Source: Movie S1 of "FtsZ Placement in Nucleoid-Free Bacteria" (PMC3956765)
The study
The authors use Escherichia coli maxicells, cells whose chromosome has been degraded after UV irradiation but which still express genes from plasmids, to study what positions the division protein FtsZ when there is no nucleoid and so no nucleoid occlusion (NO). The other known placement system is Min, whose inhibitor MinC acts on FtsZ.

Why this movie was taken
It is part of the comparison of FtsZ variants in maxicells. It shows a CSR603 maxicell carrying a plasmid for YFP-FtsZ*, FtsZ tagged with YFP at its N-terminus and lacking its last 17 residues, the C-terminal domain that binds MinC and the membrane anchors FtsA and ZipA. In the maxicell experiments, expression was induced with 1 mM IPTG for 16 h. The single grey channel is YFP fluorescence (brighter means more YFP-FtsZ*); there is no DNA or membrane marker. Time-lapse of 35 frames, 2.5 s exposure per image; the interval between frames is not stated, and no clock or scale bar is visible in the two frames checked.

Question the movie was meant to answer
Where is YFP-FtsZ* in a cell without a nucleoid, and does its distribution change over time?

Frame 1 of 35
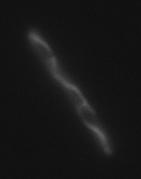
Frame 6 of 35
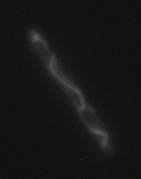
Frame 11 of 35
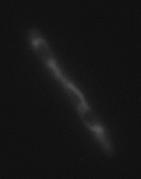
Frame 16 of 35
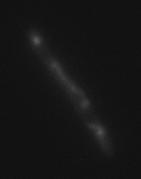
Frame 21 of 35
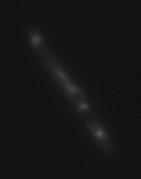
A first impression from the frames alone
One off-centre node appears to stay put from the first frame to the last. Seen: the fork in frames 1-8, the blunt fork-side end of the central bundle in frames 12-19, the oblique bar in frame 21 and the small focus in frames 22-35 all lie at nearly the same place in the cell by eye. Meanwhile the strands beside it bend, separate and collapse. The notes record only that the small focus is still late in the movie, not that it seems to inherit the position of the original fork. Inference: this site may be held at the envelope by co-assembled native FtsZ, by remaining ZipA contact with the FtsZ core, or by a pre-existing division-site remnant. It could instead be a polymer crosslink jammed across the cell width. A fixed off-centre node would mean that some placement information survives without a nucleoid and without the tail.

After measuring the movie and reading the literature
One FtsZ spot holds still as the strand collapses
In the one DNA-free bacterium filmed, a network made of a tail-less form of the division protein FtsZ collapses into spots, and one of the four main spots, lying to one side of the cell, keeps the lengthwise position of the original fork while the other three wander at least twice as far per frame; what holds it there was not tested.

What is missing comes first: there is one cell, one movie and no membrane or anchor marker, so the cause of what follows is untested.

YFP-FtsZ* lacks the tail that binds FtsA, ZipA and MinC. In this nucleoid-free cell it forms a wavy strand that forks beyond midcell and later collapses into four main spots. Does the small late spot really occupy the place of the early fork?

Along the cell, yes. With every bright maximum linked blindly at a strict gate, 1 of 88 track fragments spans all 35 frames, and it is the node: 18.3 px from the cell centre in frame 1, 19.8 px in frame 35, SD 0.79 px in a cell about 150 px long. From frame 13 the central material ranged over 15 px and the far focus over 9 px. The node's axial step variance is at least 5.5 times lower than that of each other main spot, and this survives correction for picking the stillest of four (p 0.0004-0.0005). Drift, unequal localisation error and compression do not explain it.

Several measurements limit this. Across the cell the node steps as much as the other spots, and the fork slid about 3 px sideways in the first third. In matched windows the node is stillest in 9 of 11 comparisons, not all, and a faint fifth spot seen in the last seven frames is nearly as still. A side branch shrinks into the node around frames 8-11, so the late spot may be different material. One end-point match would arise by chance about one time in five; the case rests on continuity and low axial movement.

The late node lies 3-4 px off-axis. I infer that it sits by the envelope and is locally held or wedged. Native FtsZ at 42% of its starting level could link it to remaining FtsA or ZipA; but 0 of 159 and 0 of 187 cells had midcell ZipA or FtsA with this variant. A jammed crossing is about as likely, and an unremarkable still spot remains possible. Its position, 0.62-0.63 of cell length, is no standard division site, so surviving placement information is not supported.

The source paper reports only unstructured dynamic filaments and one still cell. The nearest paper opened, on B. subtilis, reports immobile FtsZ filaments and arrest on collision in anchored rings. What is left as new is narrow: in one maxicell, a fork of tail-less FtsZ keeps its axial place through collapse of the network.

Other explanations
1. Passive crosslink or wedge (0.33, part of the best explanation). For: begins as a fork where strands meet and cross the cell width. Against: the late focus is the smallest main focus (Gaussian integral about 1,400 against 1,900-3,800 in frame 35) and no longer spans the cell, yet stays still. Untested.
2. Tether through native FtsZ with ZipA/FtsA, or core contact with the envelope (0.27, part of the best explanation). For: checks and the off-axis position. Against: checks. Untested.
3. Nothing special: one of several foci happens to sit still in a cell changed by long illumination (0.30). For: 1 cell, chosen after viewing; a faint focus is nearly as still over 7 frames; the far focus also ends near an early maximum. Against: selection-corrected p 0.0004-0.0005, within this cell only.
4. Division-site remnant or surviving placement cue (0.06). For: constant position only. Against: 0.62-0.63 is neither midcell nor a quarter; 0 of 102 YFP-FtsZ* maxicells had midcell sharp rings. No marker, untested.
5. Drift, tracking or codec artefact (0.04). Tested and not supported.

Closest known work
Nearest opened: PMC8079713 (passages). B. subtilis Z-rings: 35% of FtsZ filaments are immobile in nascent rings, and colliding filaments aggregate and temporarily arrest. Same: immobile FtsZ, and arrest where filaments meet. Differs: native anchored FtsZ in a ring, in a cell with a nucleoid. Left as new: a fork of tail-less FtsZ that keeps its axial place while the rest of the network collapses, in 1 maxicell.
PMC3956765 (opened): the source; same protein and cell type, no fixed node reported.
PMC7078482 (opened, passages): FtsZ foci persist indefinitely in B. subtilis minD mutants; same lasting foci without Min action, but anchored full-length FtsZ.
PMC5471200 (opened, passages): untethered plant FtsZ2 forms long filaments in E. coli; no fixed node in the passages read.
PMC5405962 (opened, passages): nothing on this.
PMC6016244, PMC5473857, PMC3229571 (abstracts only, not opened): ZipA organises or stabilises FtsZ; bear only on a possible tether.

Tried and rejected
Rejected as explanations: stage drift; codec freezing or repeated frames; search-window bias, by blind linking; unequal localisation error; picking the stillest of four.
Not used: end-point match alone, about 20% by chance; Gaussian fits in frames 9-11, which hit the width limit, and early Gaussian integrals, because strands are not spots; steepest-gradient ends, which followed foci rather than poles, so a check ends are used.
Came out against the reading: lateral steps no different from other foci; 2 of 11 matched windows favour another track; a faint fifth focus nearly as still.
At a 5 px gate the first-pole focus is also tracked in all 35 frames, with SD 2.08 px.
Not resolved: photodamage, unequal fading, and why the network collapses.

